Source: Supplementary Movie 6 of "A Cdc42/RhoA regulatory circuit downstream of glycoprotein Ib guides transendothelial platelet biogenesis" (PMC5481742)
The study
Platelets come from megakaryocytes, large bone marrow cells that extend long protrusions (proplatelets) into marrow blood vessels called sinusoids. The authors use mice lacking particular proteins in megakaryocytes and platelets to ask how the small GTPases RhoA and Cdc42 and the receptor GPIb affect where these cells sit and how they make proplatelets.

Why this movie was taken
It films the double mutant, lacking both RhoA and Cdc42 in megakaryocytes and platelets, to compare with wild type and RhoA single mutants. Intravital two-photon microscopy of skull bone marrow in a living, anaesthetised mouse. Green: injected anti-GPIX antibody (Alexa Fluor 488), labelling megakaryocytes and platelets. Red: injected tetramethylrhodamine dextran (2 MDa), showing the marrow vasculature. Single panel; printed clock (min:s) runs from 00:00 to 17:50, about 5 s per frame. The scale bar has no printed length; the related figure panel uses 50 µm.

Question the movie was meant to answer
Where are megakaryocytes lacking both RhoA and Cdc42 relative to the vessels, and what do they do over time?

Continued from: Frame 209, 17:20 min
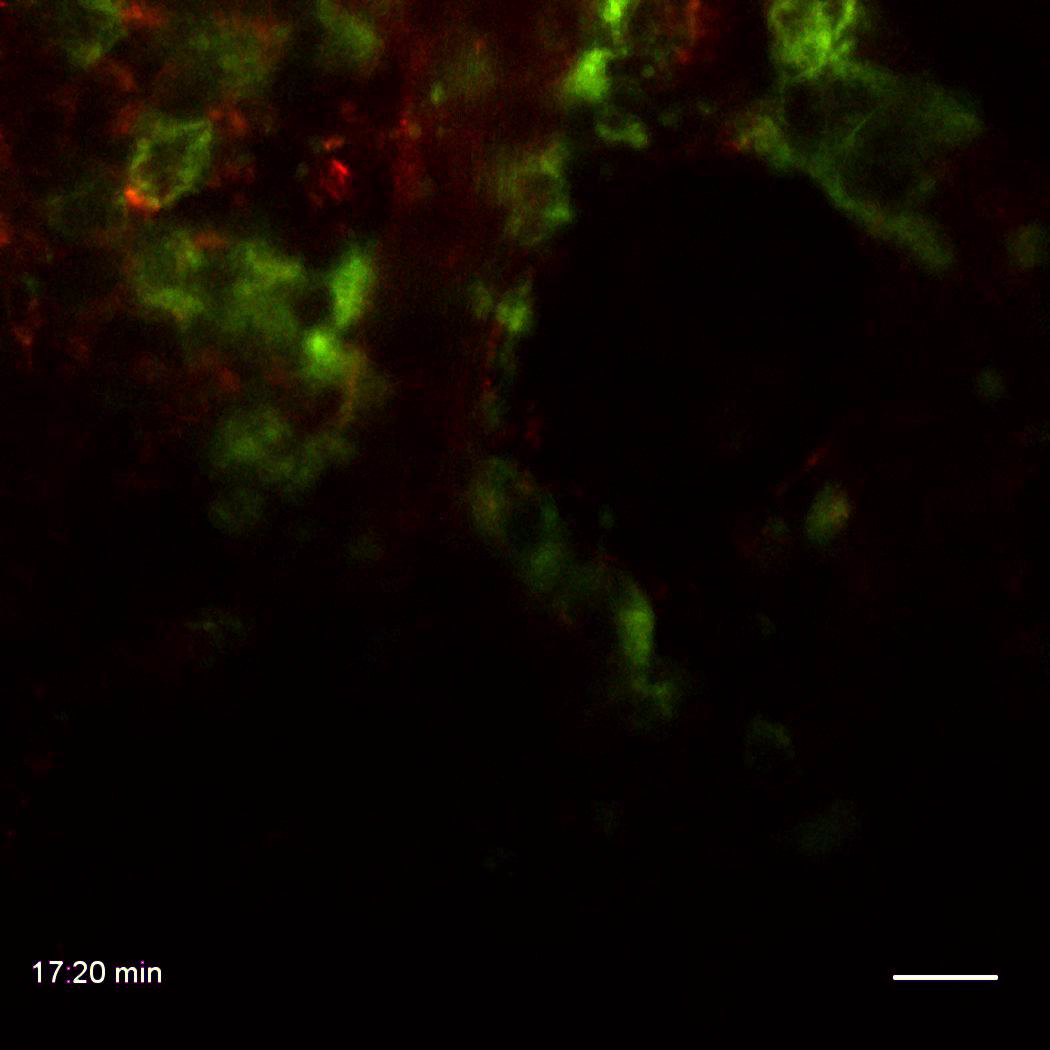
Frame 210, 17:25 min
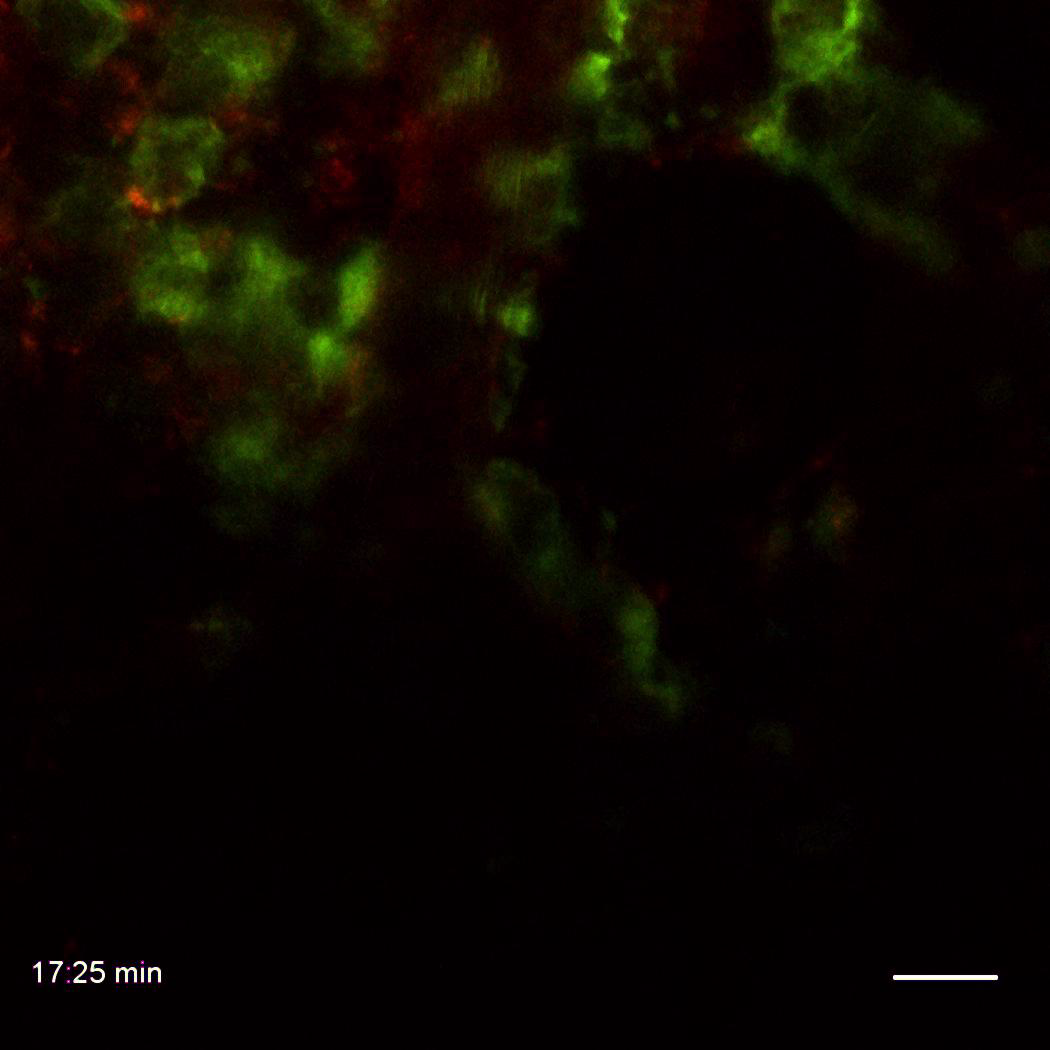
The double-mutant megakaryocytes stay in place beside the sinusoids, and the sudden differences over these five seconds most likely come from the tissue moving in depth. Cells far apart change cross-section together: the cluster's outer cell shows a more ring-like profile, the cell below dims, and the line across the large cell by the other vessel weakens. The cluster's two bright lobes look more separate, with a wider cleft behind the upper one, but a narrow link remains. Such a fast change shared with other cells favours two touching cells, or folds of one, over active constriction.

The faint haze past the dextran line fades along with the line, so it was more likely out-of-focus signal than a bulge into the lumen. The small body by the neighbouring vessel dims without clearly moving, which fits a change of plane rather than release into blood.

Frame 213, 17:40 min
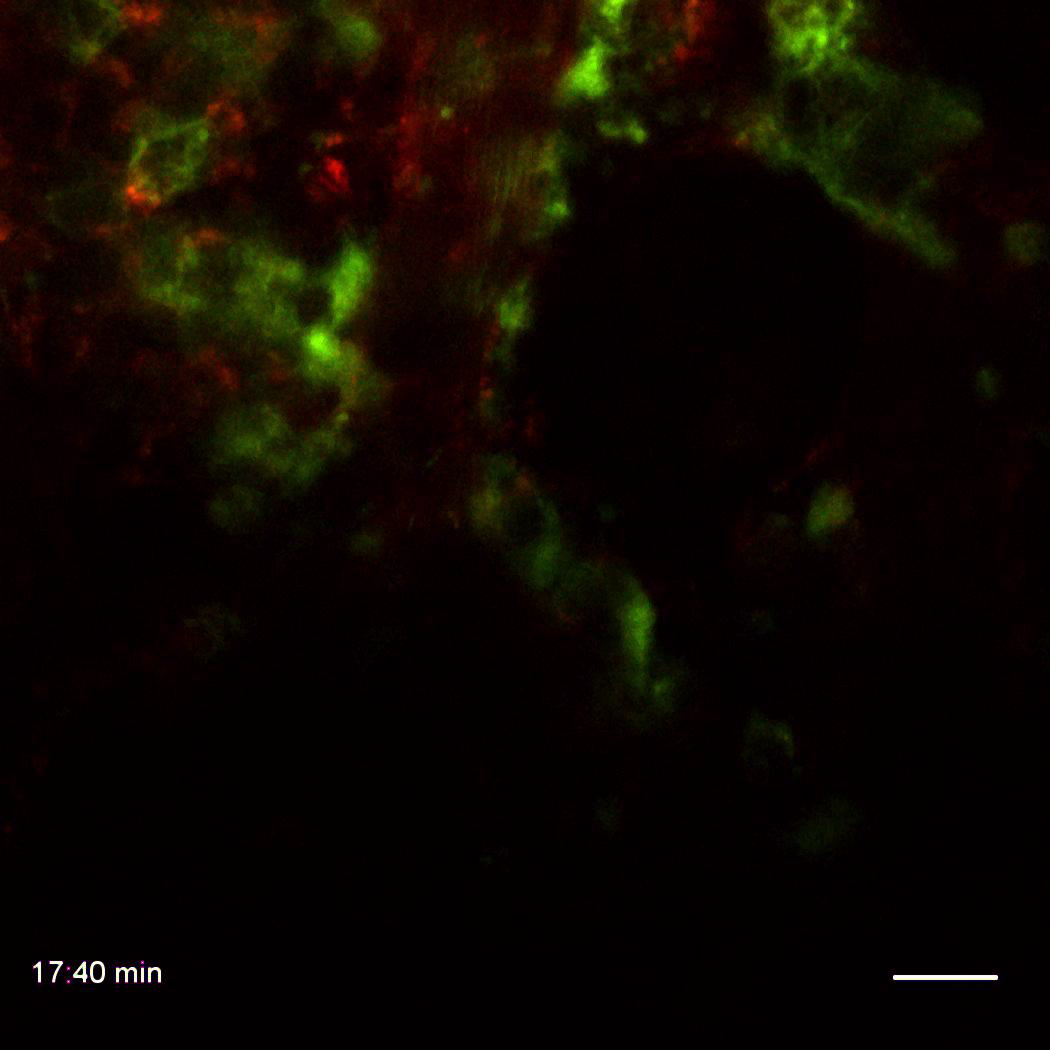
The double-mutant megakaryocytes stay beside the sinusoids, and another small depth shift, rather than remodelling, explains most of what changed. Little differs until 17:30. Then cells far apart change cross-section within five to ten seconds: the cluster by 17:35, the elongated cell and the large cell by the other vessel by 17:40.

The new plane helps with the cluster. Its two bright lobes are still joined by a narrow neck, so neither is released. The lower lobe now continues as an arched GPIX-positive rim along the sinusoid side to the profile below, around a GPIX-poor space. This could be one large megakaryocyte curving around its nucleus, or neighbouring cells in contact.

The large cell's lower edge sharpens, but its tip does not lengthen. The small body beyond it reappears almost in place, supporting dimming by depth and continued adhesion. Streaks near the central sinusoid's wall show that blood still flows, yet no whole megakaryocyte enters.

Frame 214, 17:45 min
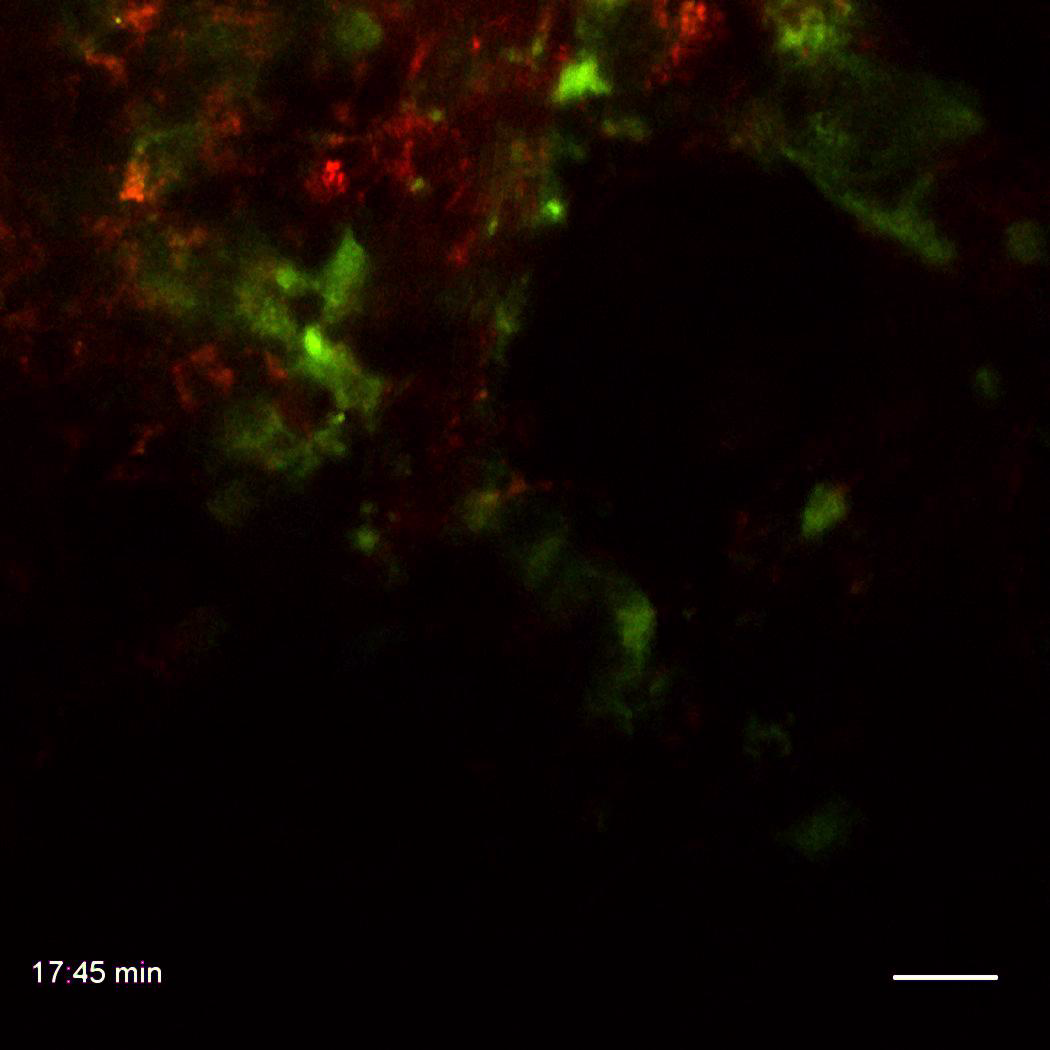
The double-mutant megakaryocytes are still beside the sinusoids, and another shift in tissue depth explains the abrupt changes over these five seconds. The ringed cell farther into the marrow loses its outline and the elongated cell loses its GPIX-poor interior, while dextran becomes patchy and net-like along the upper central sinusoid. The plane there probably now grazes endothelium that has taken up dextran, rather than cutting through open lumen.

In the cluster, GPIX-positive bridges now nearly enclose the cleft behind the upper lobe, and the lower lobe appears as an oblique band reaching toward the vessel. Faint signal already lay there at 17:40, so this is unlikely to be a new protrusion. The GPIX-poor space below contains weak dextran signal, so my suggestion of a nucleus is less secure; a gap between cells or a small vessel fits as well.

Small GPIX-positive spots sharpen near the sinusoid, possibly adherent platelets. The small body by the other vessel shifts only slightly, and no release or whole-cell entry is seen.

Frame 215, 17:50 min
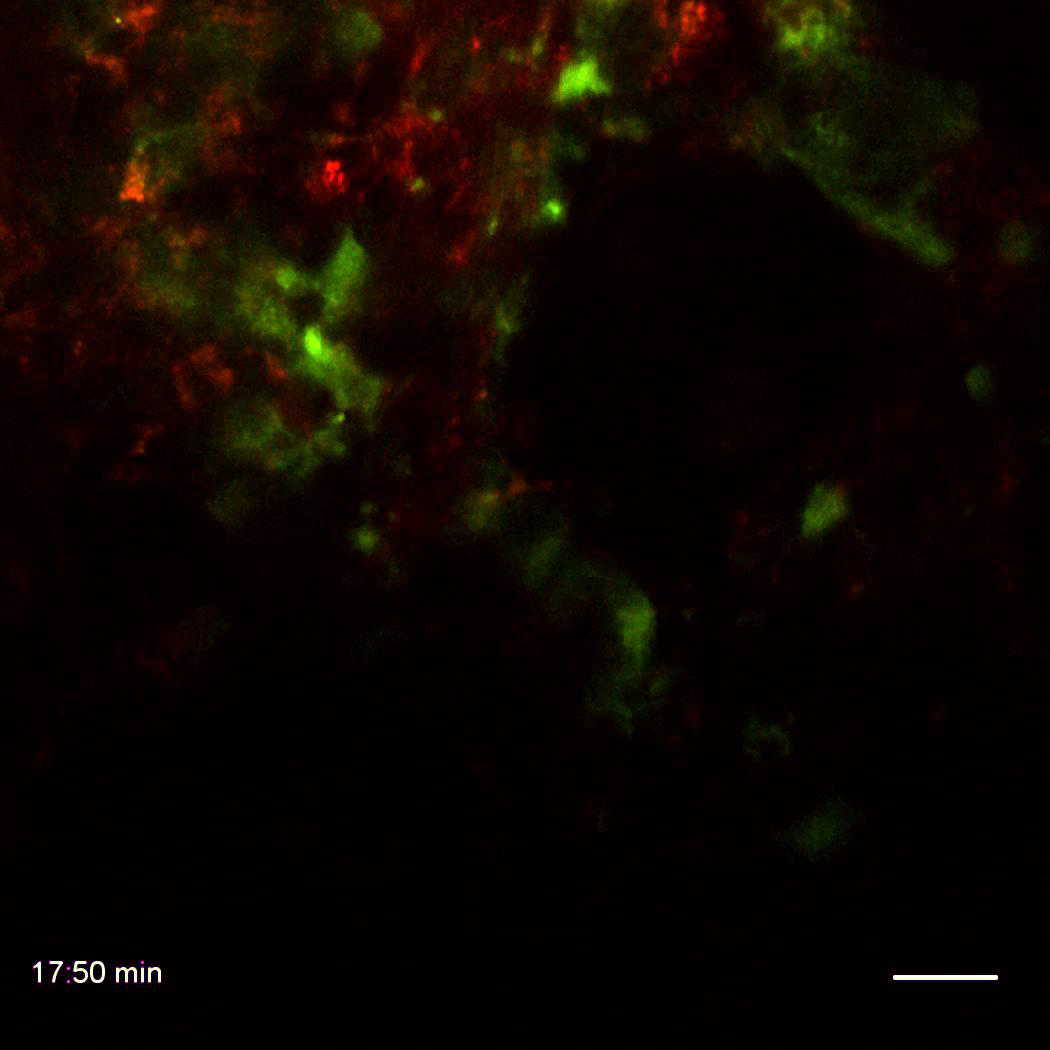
The double-mutant megakaryocytes end the movie beside the sinusoids. Only the area around the large cell by the other vessel updates: its far side dims while its vessel-facing edge and tip persist. The small body becomes clearer, but shifts only a few micrometres (if the bar is 50 µm) in the same direction as the tip and a nearby rounded body. This fits shared tissue movement, with the body still adherent. The cluster and central sinusoid are identical to the previous frame, so that part is a repeated image and says nothing about stillness there.

Over almost 18 minutes, no whole megakaryocyte visibly entered a vessel. One proplatelet-like strand stayed in the central sinusoid for over seven minutes, stretched and lost its bright end, so some proplatelet-like material still reaches the blood without RhoA and Cdc42, although its parent was never seen. The body that left the large cell's tip is weaker evidence for shedding, because it had first slid along that cell as a separate object. The lack of entry fits a need for Cdc42 in the whole-cell crossing reported after RhoA loss, but one short, single-plane movie cannot establish that.

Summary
Megakaryocytes beside marrow sinusoids make platelets by pushing membrane through the endothelium, where flowing blood helps release it. RhoA and Cdc42 regulate the actomyosin behind cell positioning and protrusion. In this double mutant, an elongated cell, a crowded cluster and a large profile by a second vessel, perhaps two touching cells, stay against the vessels from 00:00 to 17:50. Passing-cell streaks suggest continuing blood flow for much of the movie. A thin GPIX-positive strand trails in the central sinusoid at about 01:15 to 02:00. A thicker one enters from upstream at 05:15, holds its place for minutes, stretches from 10:30 to 11:10, bends by 12:20 and loses its bright end between 12:45 and 12:50, while a fainter strand stays by the wall: probably a proplatelet, possibly releasing its end. Separately, a GPIX-positive body about 12 µm across (if the bar is 50 µm) slides along the large cell's flank from about 01:35, reaches its tip, parts from it at 05:50 and creeps away. The cluster's lobes remain joined. Depth shifts, most obvious after 17:20, explain many late shape changes, and signal fades, almost completely in the lower part of the field.

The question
Partly answered. Double-mutant megakaryocytes mostly sit crowded beside the sinusoids, apparently on the marrow side: the 00:00 frame shows their contacts, and thin dextran lines at 09:50 and 14:05 support that side. They largely stay put through 17:50, and no whole cell visibly enters a vessel. The clearest platelet-forming event is the strand seen from 05:15 to 12:45, whose parent is not visible; none of the well-resolved cells is seen extending a long proplatelet. In the study's wild-type movie, a proplatelet with a thick head and thin tail also moves along a sinusoid wall over minutes. Since RhoA loss alone is reported to allow whole-cell entry, the result fits a need for Cdc42 in crossing. One plane and about 18 minutes cannot establish that, nor show how often proplatelets form.

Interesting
First, the small body beside the large cell looks shed if only its separation at 05:50 is considered, but it was already a rounded, ring-like object sliding along the cell minutes earlier. It may be a platelet-coated leukocyte or small megakaryocyte-lineage cell. It moves about 20 µm from 07:35 to 10:05 and a similar distance by 17:50, partly with the tissue. Good confidence in the sliding and slowing, low in its identity. Volumetric imaging with megakaryocyte-lineage and leukocyte labels would test it.

Second, a fine GPIX-positive line crosses the large profile throughout the movie. It is probably a border between two touching megakaryocytes, which would fit crowding at the vessel; demarcation membrane or a fold could look similar. Low to moderate confidence. Volumetric imaging with a nuclear label, or electron microscopy, would decide.

Third, the central strand stays tethered by a faint thread while it stretches and bends, and when its bright end vanishes a fainter strand appears nearer the wall. Flow may have broken off the end of an anchored proplatelet, or the whole strand may have swung partly out of plane. Moderate confidence in the tether, low in release. Fast volumetric imaging with measured flow, and microtubule inhibition, could separate flow-driven from active elongation.

